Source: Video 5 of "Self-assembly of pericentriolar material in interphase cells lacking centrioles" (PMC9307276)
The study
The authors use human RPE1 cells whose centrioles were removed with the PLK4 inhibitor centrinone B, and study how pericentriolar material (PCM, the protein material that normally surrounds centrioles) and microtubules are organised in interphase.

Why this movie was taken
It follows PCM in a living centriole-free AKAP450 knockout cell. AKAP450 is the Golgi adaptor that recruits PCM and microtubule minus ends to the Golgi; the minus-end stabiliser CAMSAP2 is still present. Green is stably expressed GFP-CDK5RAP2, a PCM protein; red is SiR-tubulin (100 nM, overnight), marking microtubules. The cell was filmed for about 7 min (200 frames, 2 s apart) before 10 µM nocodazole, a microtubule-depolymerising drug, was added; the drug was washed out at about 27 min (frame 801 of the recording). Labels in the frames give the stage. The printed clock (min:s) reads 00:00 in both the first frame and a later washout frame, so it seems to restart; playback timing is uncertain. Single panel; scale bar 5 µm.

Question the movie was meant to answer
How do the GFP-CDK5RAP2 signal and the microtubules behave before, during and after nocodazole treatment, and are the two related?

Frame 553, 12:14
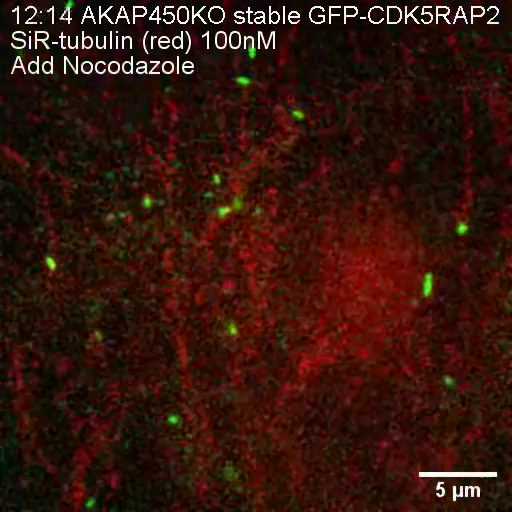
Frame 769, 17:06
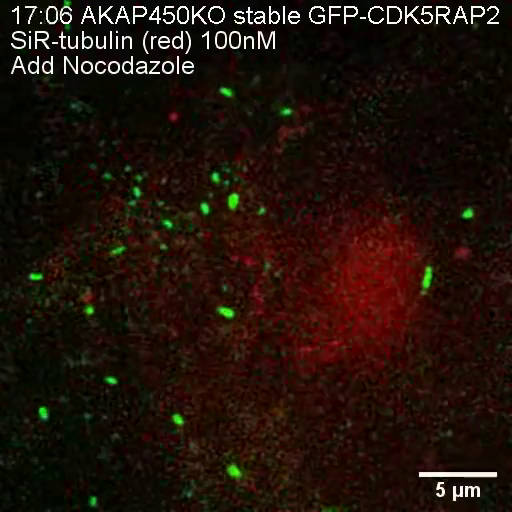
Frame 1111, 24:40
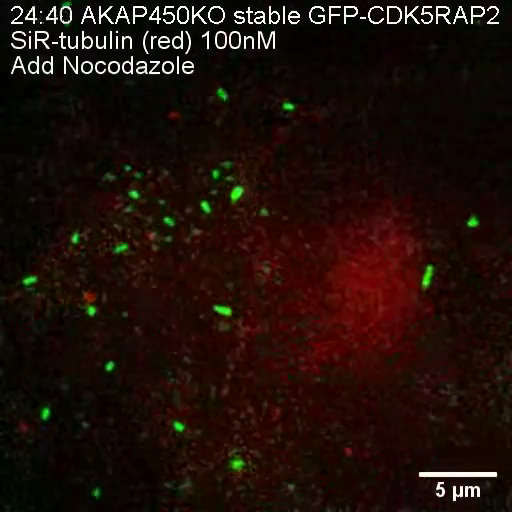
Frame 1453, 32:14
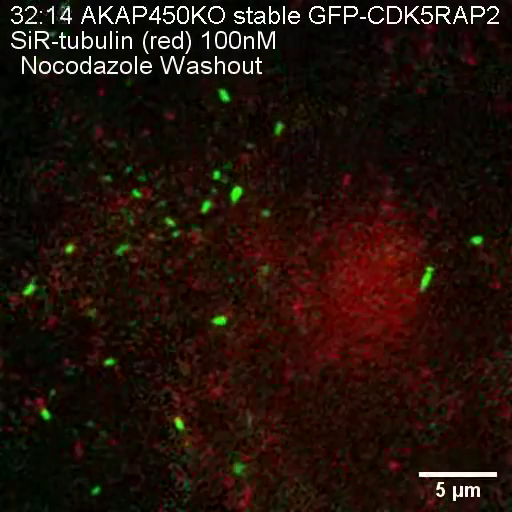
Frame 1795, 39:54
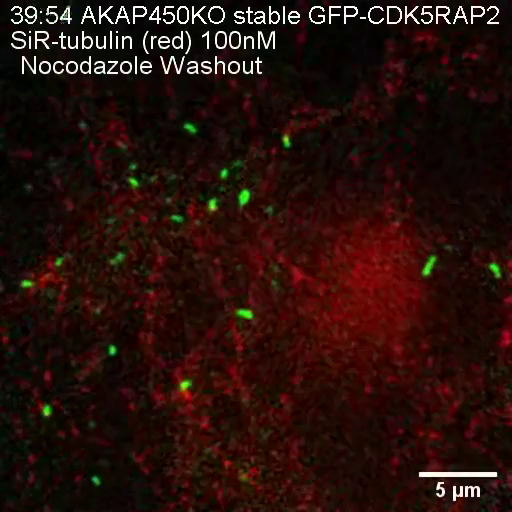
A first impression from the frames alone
A PCM rod turns about a quarter turn in place as its microtubules vanish, then starts turning again after washout. Seen: the rod is roughly parallel to the neighbouring bundles until about 13:40, oblique at 15:26 and nearly perpendicular to them by 17:06. It keeps that new orientation until about 27:26 while barely moving. After washout its axis differs in frame after frame (30:54, 34:14, 36:00, 37:40, 39:26, 41:06). Inference: microtubules may set the orientation of PCM as well as its position, by lateral binding or opposing motors. Loss of tracks would release stored torque, and regrowing polymer would apply new torque. The notes measured translation and mention only slight tilts. Out-of-plane tilting or exchange of two overlapping bodies could mimic rotation.

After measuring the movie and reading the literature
Elongated PCM clusters wobble less without microtubules
In one cell, a rod-shaped cluster of centrosome material swung about 60 degrees in two jerks while the last microtubules were being lost and then held its direction; elongated clusters in general wobbled less without microtubules, but the cause of the swing was not tested.

What turned the rod is untested: dynein inhibition was too noisy to read, contact with a filament cannot be resolved, and two supporting tests failed (below). What follows is one cell.

In centriole-free AKAP450 knockout cells, small PCM clusters ride along microtubules. The first reader noticed one rod-shaped cluster turning as nocodazole removed the microtubules, holding its new direction, then turning again after washout.

Seen: the rod was near vertical, 99-103°, until about 13:40 and ended at 161°, a net 60°, not a quarter turn. It turned in two jerks, each with a jump (about 1.5 and 0.65 µm), so not 'in place'. Neighbours stayed still, so the stage did not move. It then held direction at 5.5° per minute, against 15-17° in the other main stages. The angle quoted at 34:14 is unreliable because the rod then looks round and dim.

Does it hold beyond the rod? The freezing does, in this cell: with the rod excluded, elongated clusters changed by 27° per minute with microtubules (11 tracks), 7° without (10) and 16° in regrowth (23). The difference survives brightness matching; 6 of 7 followed clusters became more mobile on regrowth. Video 2 points the same way weakly. Motion blur may add to the wobble of moving clusters.

The big late turn does not: 10 of 10 other clusters turned 15° or less over the interval in which the rod turned 22°. Over the full drug interval the rod turned 55°, and 2 of 5 others about 32°. Two of 10 turned 19° and 44° even with no microtubules.

Cause: the paper describes, in a related knockout, a stage when few remaining microtubules pull PCM about through dynein. Pulling fits the jumps and the filaments still visible. But turning and displacement were not significantly coupled in late depolymerisation once windows did not overlap, and polymer near the rod ranked 7-8 of 18, nothing special. Coupling holds in regrowth (5 of 5 offsets). I put pulling at about 55%; stored tension, the first reader's idea, cannot be separated from it.

The paper's figures show immobility in nocodazole and renewed motion after washout, never angle. Loss of organelle alignment in nocodazole is published for mitochondria. What is left as new is the angular measurement on PCM in one cell: modest and mostly expected. Z-stacks at full rate with dynein inhibition would decide the cause.

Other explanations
1. Loss of an attachment releasing stored torque or tension (first reader), about 15%. It also predicts a jump and turn with neighbours still. Polymer was still present at both steps, which does not separate it from pulling.
2. Out-of-plane tilt or exchange of two granules, about 15% for the drug-phase turn. For: near the resolution limit, a faint granule nearby, a dip in aspect at frame 726. Against: aspect and intensity otherwise steady. Favoured at 34:00-35:30.
3. Passive or non-microtubule turning, about 10%. For: 2 of 10 other bodies turned 19° and 44° in the free phase. Against: wobble is lowest then.
4. Stage shift or refocus, about 3%. Frames 536-570 are blurred, but neighbours stay put at the steps.
5. Fit noise or motion blur, about 2% for the 60° net turn. Noise floor near 3° per 6.7 s; blur may inflate wobble of moving bodies with microtubules present, so part of the stage difference could be blur.

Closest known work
Nearest opened: PMC10008531 (passages): mitochondria align with microtubules (RMSE 8.95°), lost in nocodazole (54.7°), with slower shape fluctuations. Same principle; differs in being an organelle, population data. PMC9307276 (source, passages): same cell, translation and freezing, no angle. PMC5638882 (passages): rod cargo changes orientation with direction changes in transport; endocytic nanorods. Abstracts only: PMC9767927, PMC11304332. Left as new: angle and angular wobble of acentriolar PCM clusters through drug and washout, in one cell. I found no paper measuring it in two searches on PCM and centrosomes.

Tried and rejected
Overlapping-window correlation in late depolymerisation: not significant without overlap, withdrawn. Extra polymer near the rod: not found. Unmasked fibre alignment: 5° agreement with no microtubules, so bleed-through or colour compression, rejected; masked, the rod is 14° from fibres before drug and all bodies 23° against 35° shuffled, partly a shared vertical field. First Video 2 run: probably tracked the printed label, redone cropped. A check gave no output. Shared reorientation: rejected; the long right-hand rod (aspect 2.9) stayed within 74-84° until washout. Paired free to regrowth at 20 s with the rod pooled: 7 of 8 up, p=0.078, not significant.

